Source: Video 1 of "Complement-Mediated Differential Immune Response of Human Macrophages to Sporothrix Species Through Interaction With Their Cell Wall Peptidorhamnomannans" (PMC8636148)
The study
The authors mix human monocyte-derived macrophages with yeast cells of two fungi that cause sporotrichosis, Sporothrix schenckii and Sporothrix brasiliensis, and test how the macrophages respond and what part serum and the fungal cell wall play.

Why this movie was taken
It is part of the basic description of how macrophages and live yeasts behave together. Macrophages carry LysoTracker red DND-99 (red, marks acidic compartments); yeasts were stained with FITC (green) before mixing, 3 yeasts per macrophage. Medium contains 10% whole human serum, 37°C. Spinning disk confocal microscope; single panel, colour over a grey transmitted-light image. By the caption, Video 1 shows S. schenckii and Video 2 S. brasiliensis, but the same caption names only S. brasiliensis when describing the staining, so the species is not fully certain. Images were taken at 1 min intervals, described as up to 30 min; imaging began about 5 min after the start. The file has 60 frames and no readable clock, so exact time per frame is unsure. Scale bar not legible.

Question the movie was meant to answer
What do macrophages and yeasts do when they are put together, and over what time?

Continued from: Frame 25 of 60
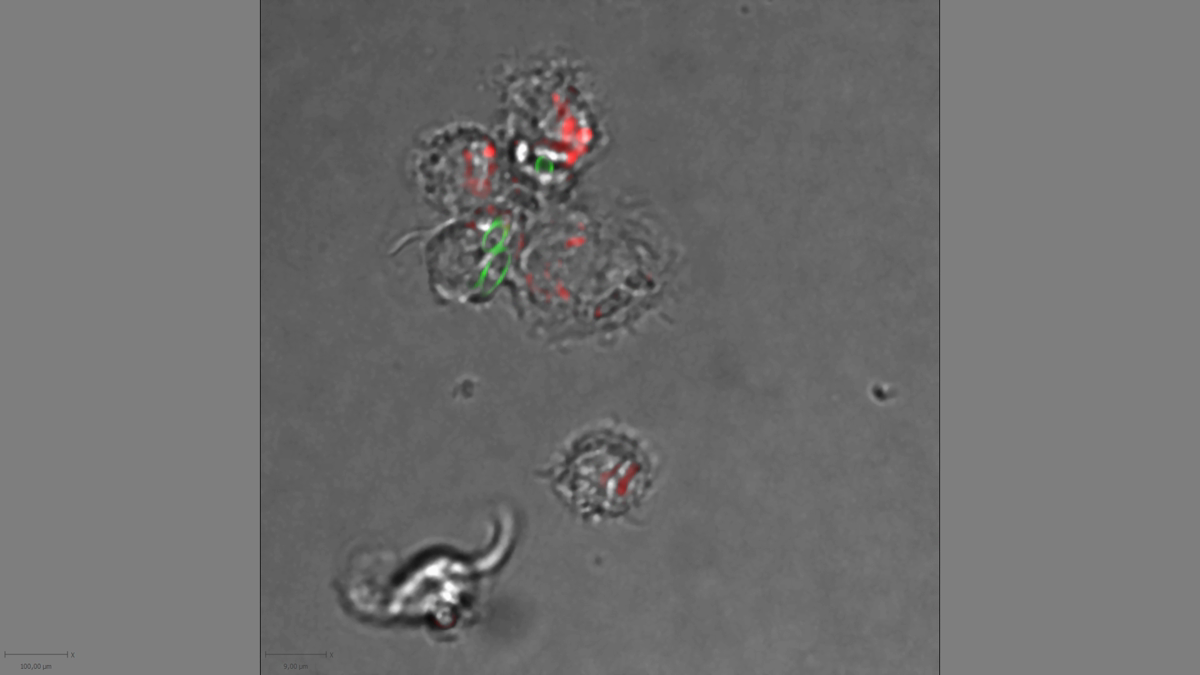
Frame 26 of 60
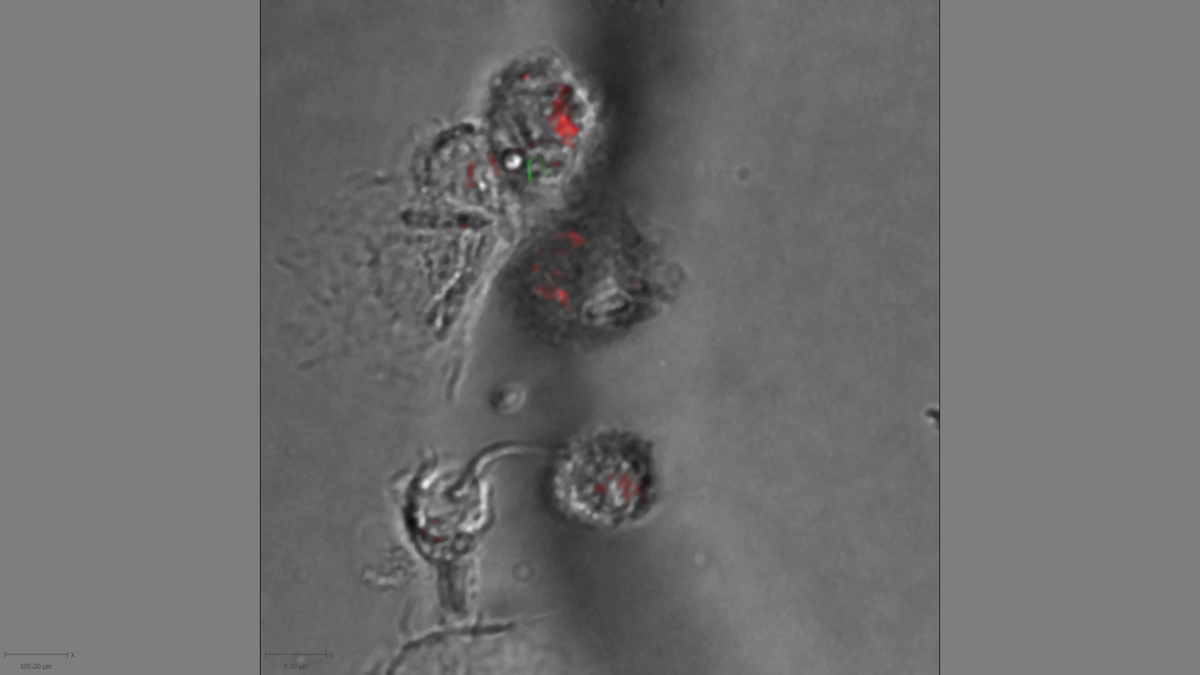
The lower-left macrophage appears flattened into a broad, thin, granular sheet that fans away from the cluster, with several elongated, yeast-like bodies lying separated within it. It spread in a similar way around frames 21–22, so actin-driven protrusion with relaxed cortical tension is a plausible cause. However, a dark shadow crosses the field in this same frame, the central cell's yeasts change contrast, and both labels dim in the upper macrophage, so part of the change may be optical. Membrane rupture cannot be excluded from shape alone.

The joined yeasts' FITC outlines have vanished there, with only a LysoTracker speck nearby. The field-wide disturbance, reorientation or a focus shift explains this loss better than sudden acidification.

The macrophage nearest the bottom has rounded up above a parallel-sided, yeast-sized body, and its long protrusion now reaches the small macrophage below the cluster, perhaps making contact. That neighbour's LysoTracker has become patchier around its cargo, so acidification there has not visibly advanced. No new uptake is clear.

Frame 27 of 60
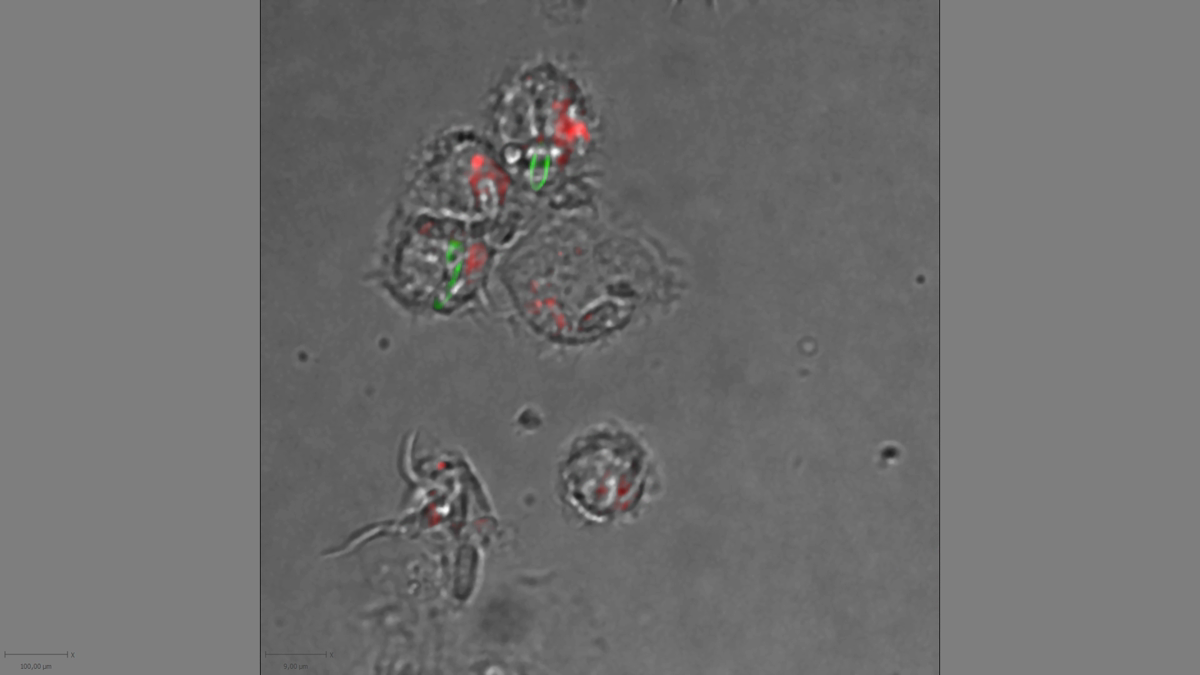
The joined yeasts are still intact inside the lower-left macrophage. Their FITC outlines have returned, so their disappearance was not acid quenching or digestion. A LysoTracker-positive compartment now lies alongside them, closer and larger than the earlier speck, but does not enclose them; lysosome delivery is plausible, fusion unproven.

This macrophage again appears compact, with only short spikes where the broad sheet lay. It may have retracted by actomyosin contraction, but the passing disturbance is also gone, so the sheet may partly have been an optical effect.

In the upper-left macrophage, LysoTracker arches around one end and both sides of an elongated, yeast-like body, supporting acidification there. The yeast below the upper macrophage's acidic cluster keeps its FITC outline without a ring.

The bottom macrophage has swapped its rounded shape for several thin, splayed processes above an elongated, yeast-sized body, and its link to the small neighbour is gone: any contact was brief. No new uptake is clear.

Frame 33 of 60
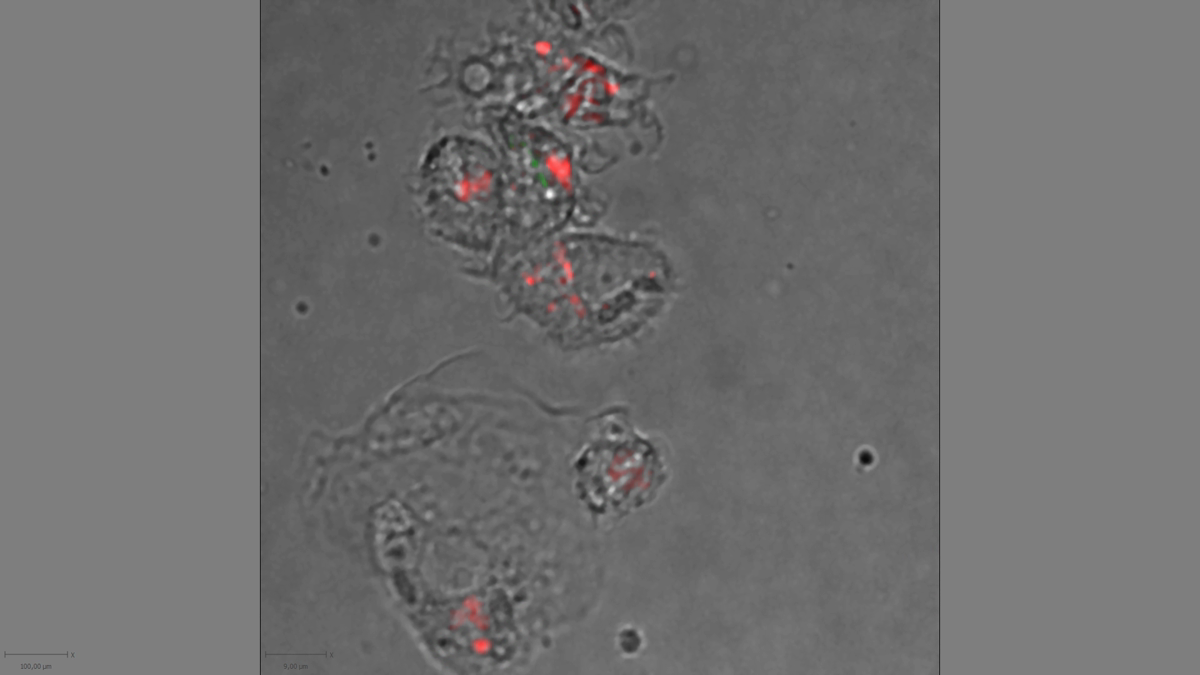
The macrophages' FITC-labelled catches are dimming, but the frames do not settle whether acid is the cause. In the lower-left macrophage, which has moved between the upper-left and central cells, the joined yeasts' label fell over about three intervals to roughly a fifth of its frame 30 level, breaking into specks. Meanwhile LysoTracker-positive compartments gathered into a bright cluster beside them. The upper macrophage's FITC-outlined yeast dimmed to nothing as well, and LysoTracker now streaks along elongated, yeast-like bodies there. Acid quenching would fit, but the cell moved and turned its cargo meanwhile, so focus, turning or bleaching would too, and no complete ring encloses the joined pair.

Acidification is not uniform: the upper-left cell has rounded and its arch has become a central patch, while the central cell's yeasts keep sharp outlines with little LysoTracker around them.

The bottom macrophage crawled out of view carrying LysoTracker-lined, yeast-like bodies. A very flat newcomer spread a broad lamella onto the small macrophage, its own LysoTracker-positive compartments gathered opposite that front. No new uptake is clear.

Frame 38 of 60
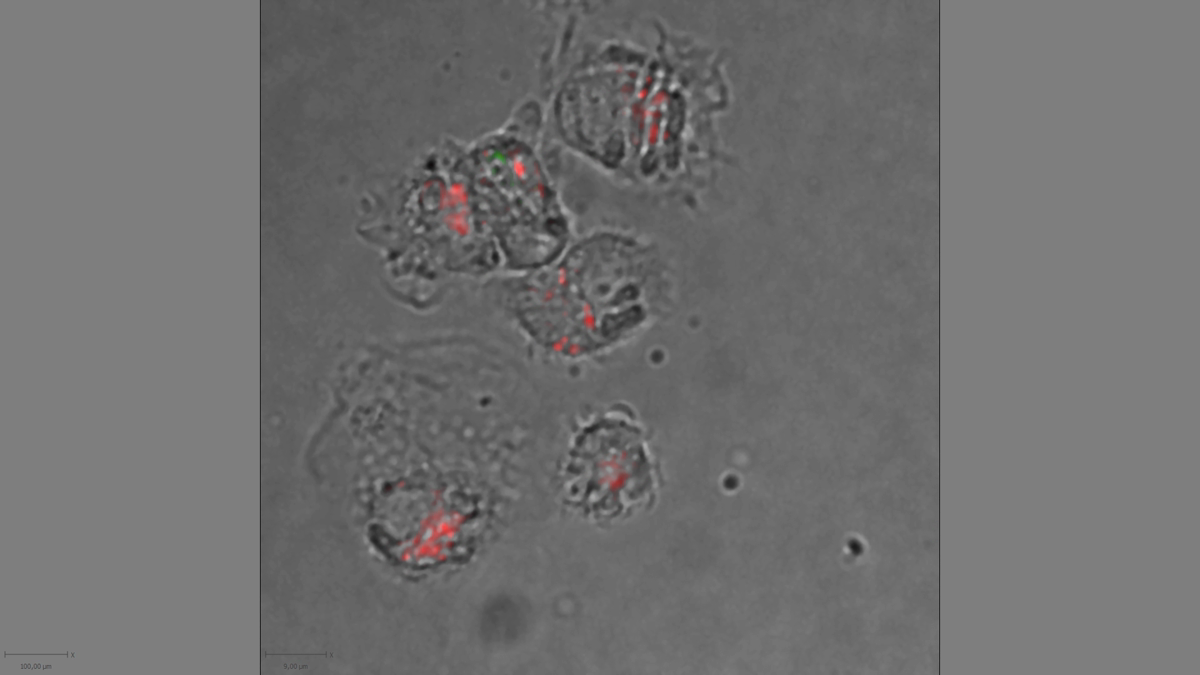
The macrophages are packing yeasts and lysosomes together, while acidification still differs from cell to cell. The upper macrophage flattened as it pulled away from the lower-left one, exposing at least five elongated yeasts, several side by side. Its bright acidic cluster resolved into LysoTracker strips between and along them, so lysosomes are probably lining or fusing with tightly packed phagosomes, although the focal plane also shifted.

In the lower-left macrophage, a thin FITC line returned and then a bright spot, while its LysoTracker cluster shrank to patches. Turning or focus therefore explains at least part of the earlier fading.

The central cell keeps a LysoTracker spot against the end of one of its two sharply outlined yeasts over several intervals: close docking, with no ring.

The upper-left macrophage stayed round, then quickly extended ruffles; near its margin LysoTracker curves over a small round vacuole, possibly a yeast seen end-on in an acidified phagosome. The flat newcomer drew its lamella off the small macrophage and gathered a larger acidic cluster beside its yeast-like cargo. No new uptake is clear.

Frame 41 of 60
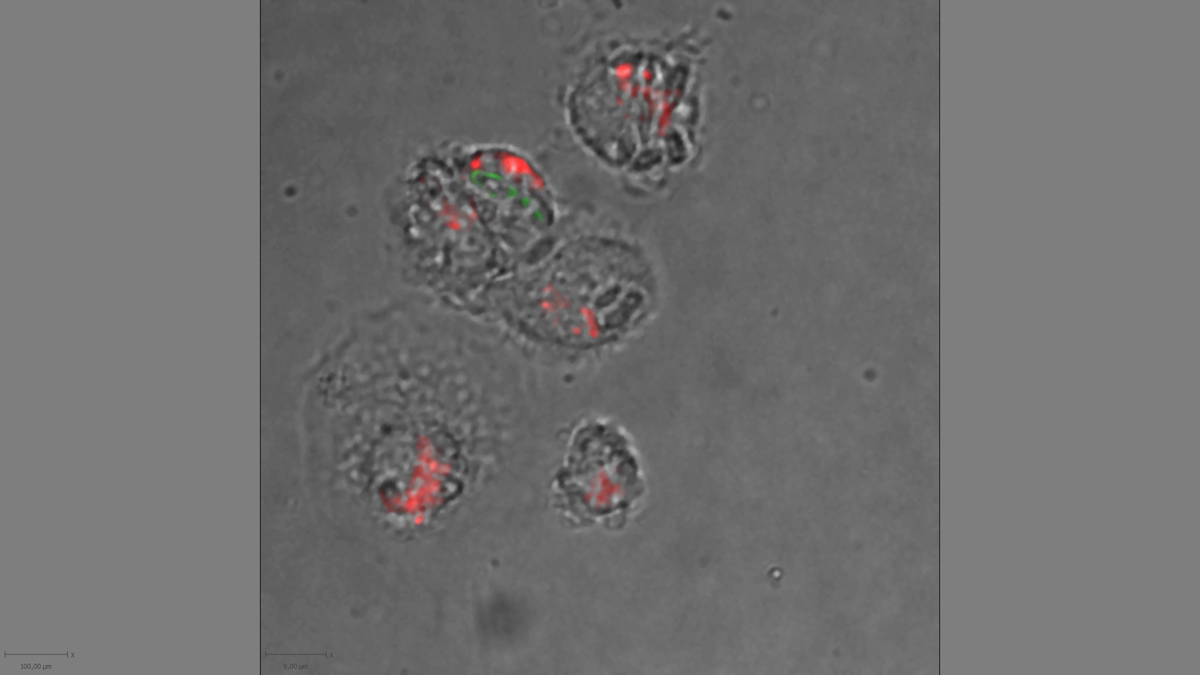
The lower-left macrophage is gathering acidic compartments around a yeast whose wall is still unquenched. Step by step, the FITC spot became strands, then one closed outline with broken pieces beyond it, regaining more than half its frame 30 signal, while LysoTracker grew into bright patches filling the space between that outline and the cell edge. The label's return rules out irreversible bleaching as the main cause of the earlier fading; turning or focus probably restored the outline. The two labels stay side by side, suggesting that lysosomes, or acidified phagosomes of unlabelled neighbours, press against a phagosome that is still not strongly acidic.

In the central cell, the docked LysoTracker spot has lengthened into a bar along the ends of both yeasts. Lysosomes may be merging or only lining up there, but no ring has formed.

The upper macrophage drew in its ruffles and rounded up, and LysoTracker brightened at one end of its packed yeasts. A yeast-like body now lies where the lower-left and central cells meet, probably older cargo brought into view. No new uptake is clear.

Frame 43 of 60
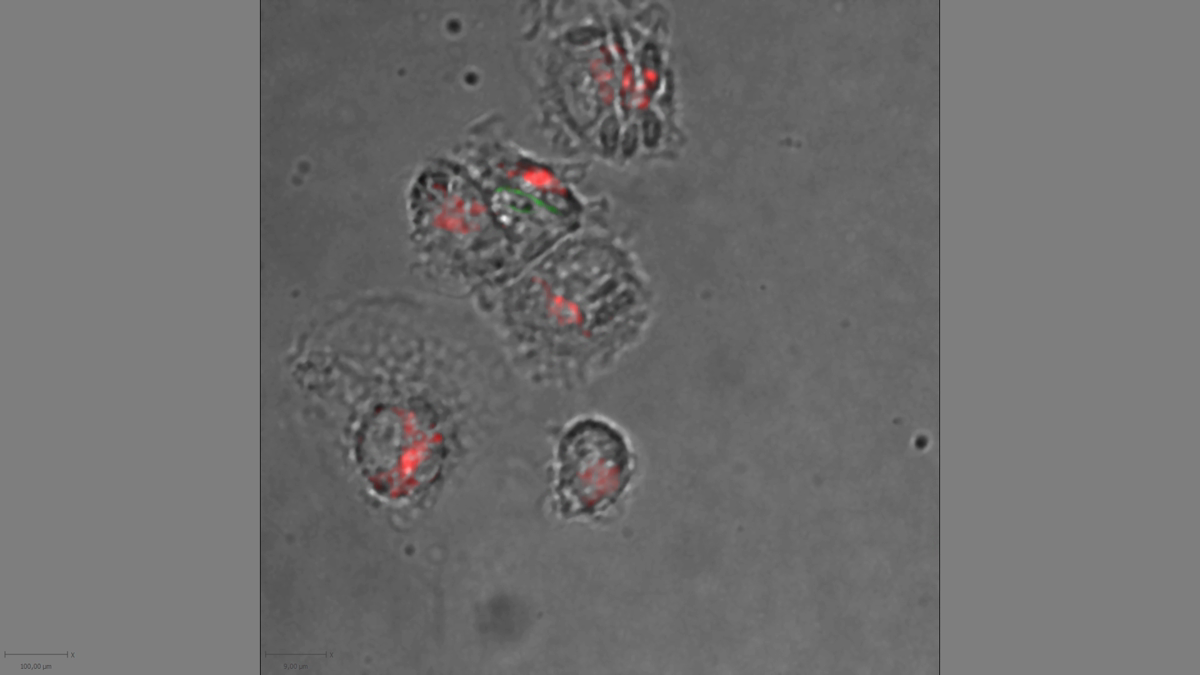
The macrophages keep reshuffling their lysosomes around yeasts they already hold, and this contact can be undone. In the central cell, the LysoTracker bar at the ends of the two yeasts, built up over at least five intervals, broke into scattered spots within one, then regrouped as a streak nearer the cell centre, while the cell spread a ruffled fringe. Lysosomes were probably moving along microtubules, with some focus change, so close docking there did not lead to visible fusion.

In the lower-left macrophage, the closed FITC outline has become a long thin line plus a short piece, probably the same walls turned or cut at another level. LysoTracker has condensed into one bright patch beside them, still without overlap, so acidification there remains unproven. This cell now meets the central cell along a straight border.

The upper macrophage crawled away and flattened, showing at least five yeast-like bodies with LysoTracker between several of them, which supports lysosomes among packed phagosomes. No new uptake is clear.

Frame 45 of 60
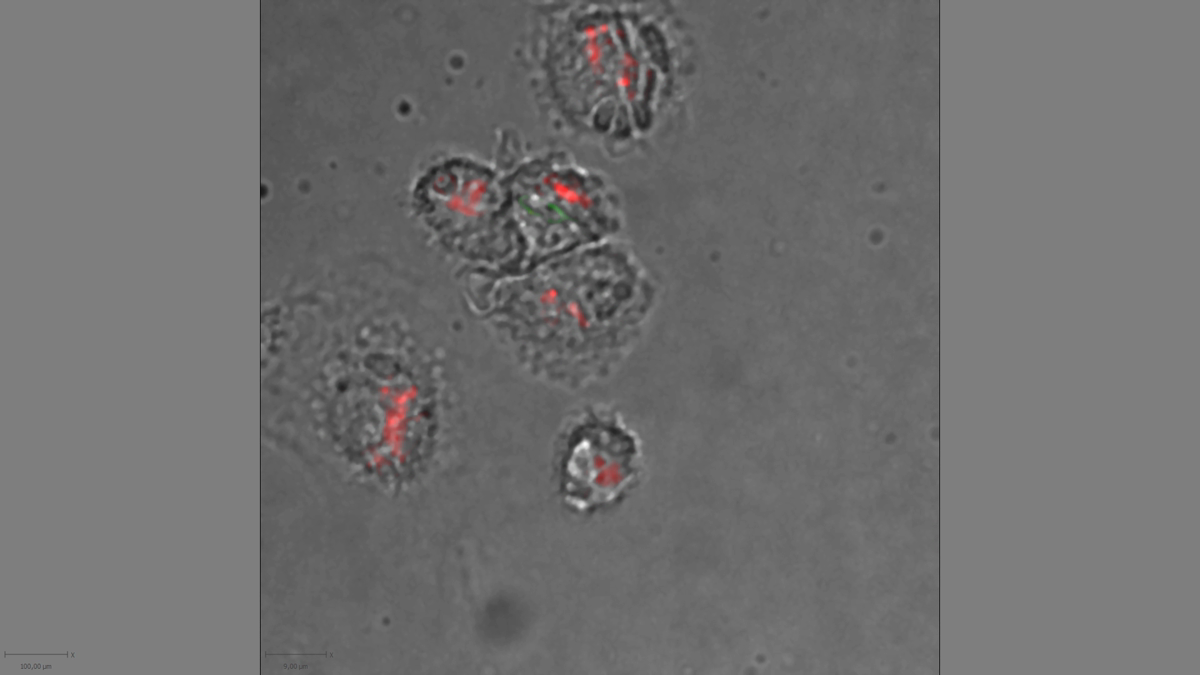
The macrophages keep turning the yeasts they hold, which limits what a changing outline can say about digestion. In the central cell, the two long, parallel yeasts became rounded profiles within about two intervals; they have probably tipped end-on as the cell reshaped, since no yeast would shorten so fast. Its LysoTracker streak split into two spots away from them, so still no acidic ring. This cell has also pushed out a thin, looped membrane fold beside its neighbour.

In the lower-left macrophage, the FITC-labelled walls now appear as two short pieces, with LysoTracker drawn into a bar alongside but not over them: the standoff continues.

The upper-left macrophage again shows a small round vacuole near its margin, with a dark centre and a faint LysoTracker rim, possibly a yeast seen end-on in an acidified phagosome. It has recurred since about frame 36, so it is probably a lasting compartment.

The flat newcomer has flattened its cell body, revealing an oval, yeast-like body outside its main acidic band. The small macrophage briefly put out and withdrew a bleb-like fold, while a refractile, vacuole-like crescent appeared inside. No new uptake is clear.

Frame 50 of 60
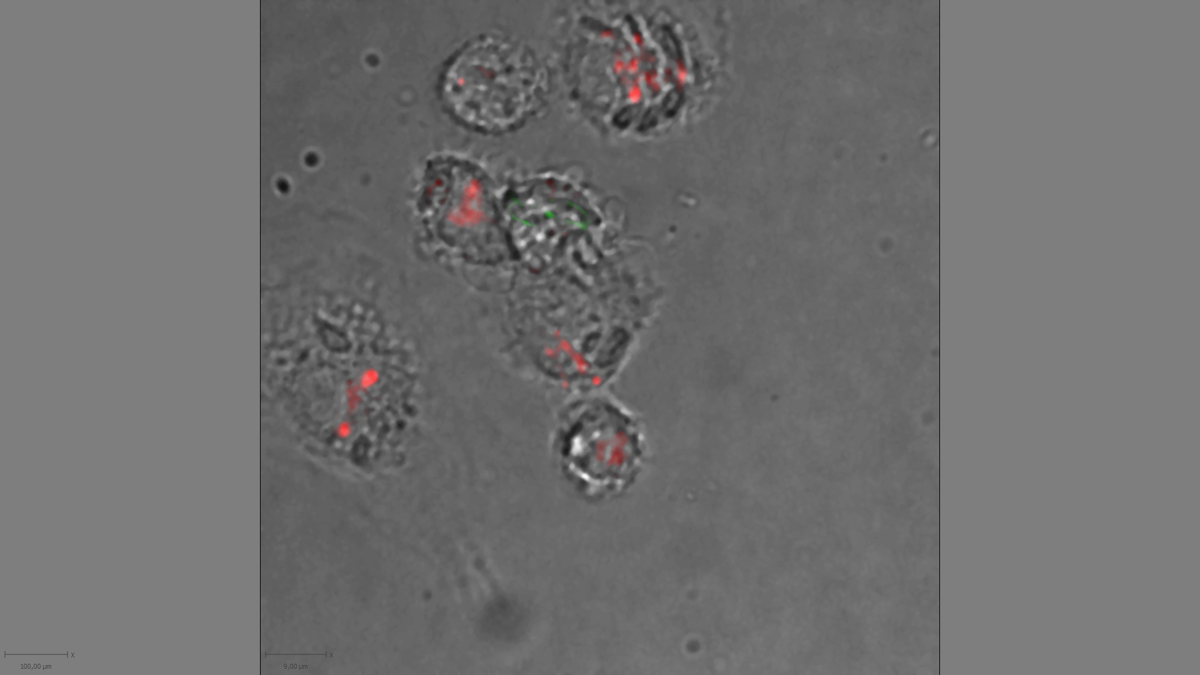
The macrophages keep moving while loaded, and the central cell now carries cargo and lysosomes as it goes. It pulled away from its straight border with the lower-left macrophage and shifted its body toward the small macrophage, touching it in the latest frame. Its two oval yeasts and LysoTracker-positive compartments moved to that end together, side by side but without a ring.

The lower-left and upper macrophages each threw out long, thin protrusions and drew them back within one or two intervals, probably by fast actin assembly and collapse. They captured no visible yeast, so this may be probing. In the lower-left cell, LysoTracker faded while the FITC-labelled wall pieces persisted, so acidification of that pair remains unproven; at its margin, though, a dark round body twice showed a faint LysoTracker lining and may be an unlabelled yeast seen end-on.

The upper macrophage still keeps LysoTracker patches among its packed yeasts, and the flat newcomer's acidic band has thinned into two main clusters. Another round macrophage has crawled in, probably already loaded: at frames 48–49 LysoTracker partly lined an oval, yeast-sized vacuole inside it. No new uptake is clear.

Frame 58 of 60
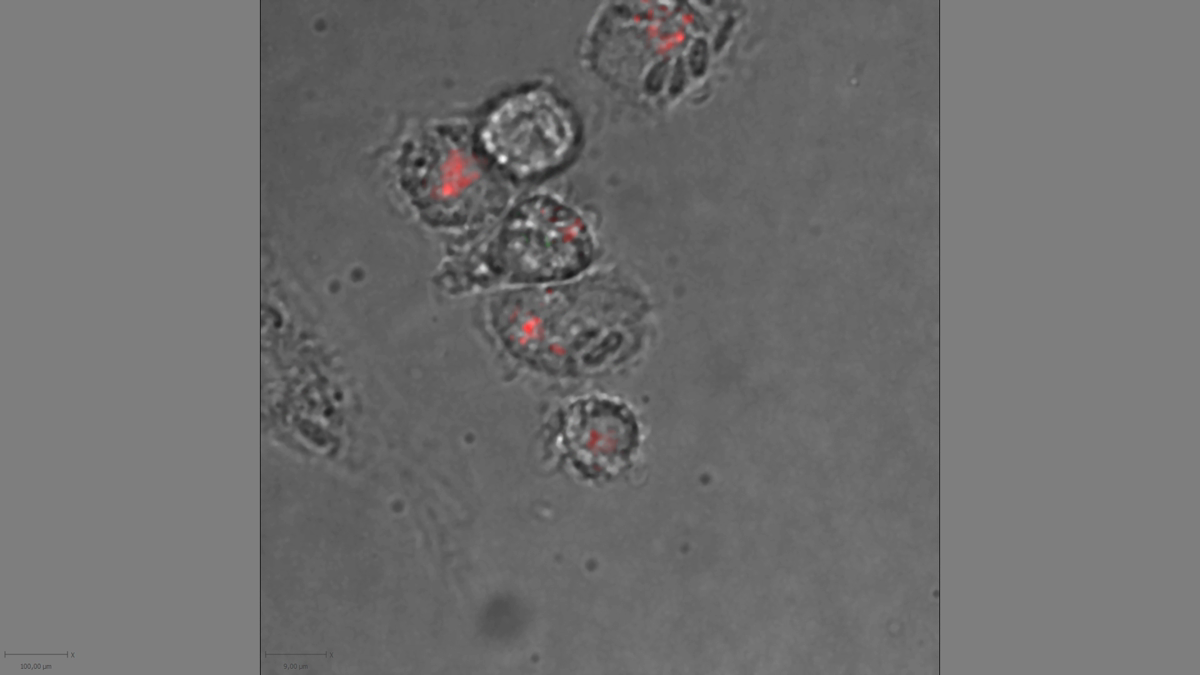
The macrophages stay mobile and loaded late in the movie, and the lower-left one again hints at acidification. Its FITC-labelled walls shortened from long strands to a speck over several intervals as LysoTracker-positive compartments massed at one end, briefly encircling a small round body; from about frame 55 a dark round body with faint LysoTracker also sits at its margin. Acid quenching of the labelled walls is possible, but the cell also stretched toward the round newcomer, then contracted into a compact body with a granular tail. The same pattern reversed after frame 33, so turned cargo or focus remains as likely.

The central cell let go of the small macrophage and re-formed its border with the lower-left one. Its two yeasts keep sharp outlines, while most LysoTracker has gathered away from them: close approach has still not produced a ring. The upper macrophage's yeasts also now fan out clear of most of its acidic patches, so that association was partly changeable too.

The round newcomer settled against the upper-left macrophage; LysoTracker covered its oval vacuole at frame 52, then faded as the cell turned refractile, probably through rounding or focus. The flat newcomer is crawling out of view. No new uptake is clear.

